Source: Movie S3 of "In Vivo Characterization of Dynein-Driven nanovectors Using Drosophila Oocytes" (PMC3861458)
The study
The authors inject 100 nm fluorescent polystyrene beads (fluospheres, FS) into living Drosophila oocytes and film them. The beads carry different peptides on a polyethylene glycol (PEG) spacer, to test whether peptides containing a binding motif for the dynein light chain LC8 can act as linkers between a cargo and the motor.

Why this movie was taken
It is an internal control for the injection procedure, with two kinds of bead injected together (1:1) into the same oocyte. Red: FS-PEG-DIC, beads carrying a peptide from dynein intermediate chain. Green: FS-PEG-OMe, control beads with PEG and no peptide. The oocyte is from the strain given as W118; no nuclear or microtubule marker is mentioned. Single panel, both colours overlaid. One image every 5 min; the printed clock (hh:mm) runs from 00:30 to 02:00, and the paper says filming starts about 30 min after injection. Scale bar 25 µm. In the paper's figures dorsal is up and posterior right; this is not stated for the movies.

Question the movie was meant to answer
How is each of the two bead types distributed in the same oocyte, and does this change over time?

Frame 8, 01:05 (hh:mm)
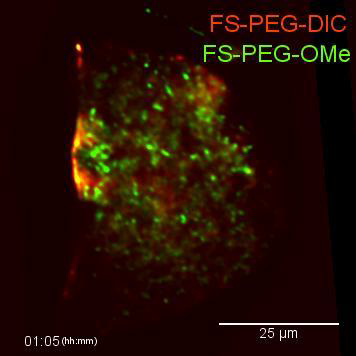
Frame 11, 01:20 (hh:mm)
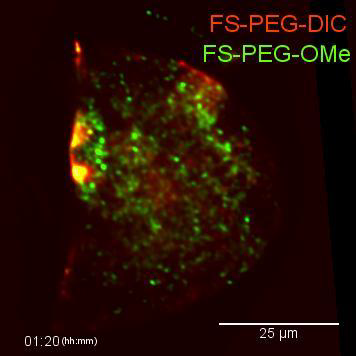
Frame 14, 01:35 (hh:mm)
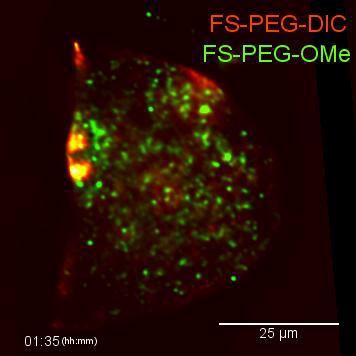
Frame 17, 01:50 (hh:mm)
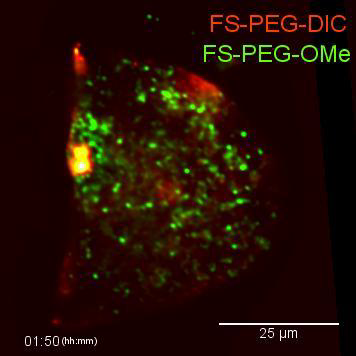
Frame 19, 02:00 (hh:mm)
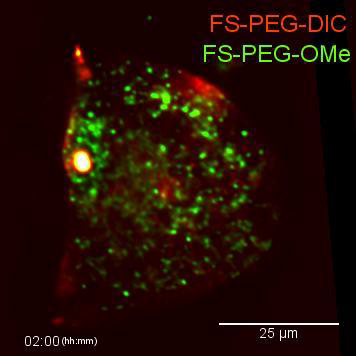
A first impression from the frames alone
The lateral patch sorts itself from a mixed cloud into a nearly DIC-only cortical wedge. Seen: before about 01:15 the patch is a mottled mixture of both bead types. A thin DIC rim then appears at the surface, thickens, and by 01:45–02:00 forms a broad wedge with OMe clumps mostly along its inner border. Unlike the anterior band, whose sorting preceded filming, this is de novo segregation on camera. Inference: local capture of DIC beads, lateral minus ends or DIC–DIC cohesion could expel OMe clumps. The wedge spreads along the surface and does not ball up, so the two cortical sites behave differently.

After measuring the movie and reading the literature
Dynein-peptide beads separate from plain beads at side
In one filmed fly egg cell, beads carrying a dynein-linking peptide were kept and packed against one stretch of the side wall and became separated there from co-injected plain beads; whether microtubule minus ends at the side wall hold them was not tested.

What could not be tested comes first: there is no z-stack, no microtubule, dynein or nucleus marker in this oocyte, no known needle entry, and no second two-colour oocyte. Everything about sorting rests on one patch in one cell.

The oocyte received equal numbers of beads with a dynein-linking peptide (DIC, red) and without it (OMe, green). The paper uses it to show DIC beads gathering by the nucleus. A second DIC site lies on the upper side wall. There, a red rim shows in frames 9-11 and grows into a wedge with green clumps on its inner side. In a fixed, drift-corrected disc the red/green ratio rises 1.65-fold from frames 10-12 to 17-19; 0 of 329 overlapping control discs reach this.

Which bead moves is less clear. Local red rises 1.18-fold while it falls elsewhere (about 2 of 329 discs reach it). Local green falls to 0.71, but about 45 of 329 discs fall more. So DIC being held or gained is the unusual part; expulsion of OMe is not shown.

Two parts of the first reading fail. The patch is already about twice as red as the cytoplasm at frame 1, and the wedge shortens after frame 11 rather than spreading.

Focus is the main danger. A bead outside the oocyte brightens and fades, and the outline grows to frame 9 and then shrinks. The sorting does not follow that bead after frame 10, but this does not exclude a slow change of plane (about 25%).

The best explanation (about 55%) is peptide-dependent retention at lateral microtubule minus ends. A lateral band occurs in 2 of 3 oocytes with LC8-peptide beads and no inhibitor (S3, S4) and in 0 of 3 controls (OMe, colcemid, anti-dynein). Against it, S2 carries the same DIC bead without a wedge, the colcemid oocyte keeps a loose clump near the cortex, and Figures 3d and S2b show peptide beads elsewhere at the periphery or posterior. Minus ends and dynein at this patch are inference.

The biology is mostly expected. Minus ends line anterior and lateral cortex (PMC4943857), and naive bicoid RNA injected into oocytes goes to the nearest anterior or lateral cortex (PMC5125753 on Cha et al.). The source prints the wedge in Figure 2e without comment. What is left as new is one synthetic-bead example with an inert bead in the same cell: a new case of a known kind.

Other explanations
1. Focus or rotation brings a pre-existing DIC layer into view: about 25%. For: external bead brightens as the rim appears; outline area grows to frame 9 and then shrinks steadily; green sharpness changes. Against: after frame 10 DIC excess and red-green correlation run monotonically with time (rho 0.96, -0.87) while the external bead rises and falls (rho with it -0.61, 0.49). But outline area also trends with time (-0.87), so this does not exclude it.
2. Needle wound or injection residue, with or without peptide-dependent sticking: about 13%. For: S1 and S2 have static bead deposits at the upper follicle layer; the patch is a protruding corner at frame 1. Against: S1 OMe residue makes no wedge; a residue of a 1:1 mix should stay mixed unless the peptide matters.
3. DIC-DIC cohesion excluding OMe, without cortex binding: about 5%. For: DIC masses compact at the anterior too. Against: the wedge stays flat on the surface.
4. Channel or codec artefact: about 2%. For: red overlaps and ringing around bright spots. Against: patch mean R about 150, below clipping; wedge also in printed Figure 2e.

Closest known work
Nearest: PMC5125753 (opened) states that injected naive bicoid mRNA accumulates at the nearest anterior/lateral cortex (its account of Cha et al. 2001, not opened) and explains this by dynein carrying it to local minus ends. Same: injected cargo ends on nearest lateral cortex. Differs: RNA, not synthetic beads; no inert co-injected particle. What is left as new: only that a synthetic LC8-peptide bead and an inert bead separate there in the same oocyte, n = 1.
PMC4943857 (opened): Patronin/Shot minus-end foci on anterior/lateral, not posterior, cortex; no beads.
PMC3861458 (source, opened): wedge visible in Figure 2e, not described.
PMC2980492 (opened): gurken anterior transport plus trapping at the anterodorsal corner; RNA-specific.
PMC8896832 (abstract only): cortical dynein moves microtubules and bulk cytoplasm; relevance is inference.

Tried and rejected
De novo sorting from an even mixture: rejected, R/G about 2.4 at frame 1. Spreading along the surface: rejected after frame 11. My own first reading that purity rises mainly because OMe beads leave: withdrawn; it holds in the following disc, but in the fixed disc the OMe fall is ordinary and the DIC change is the outlier. Drift from the top-left red spot failed (clipped or wrong object). S4 frame 7 ratio 1.46 is an interior cloud in the box, so the band is read from frame 9 on. Single-bead tracking is impossible at 5 min intervals.

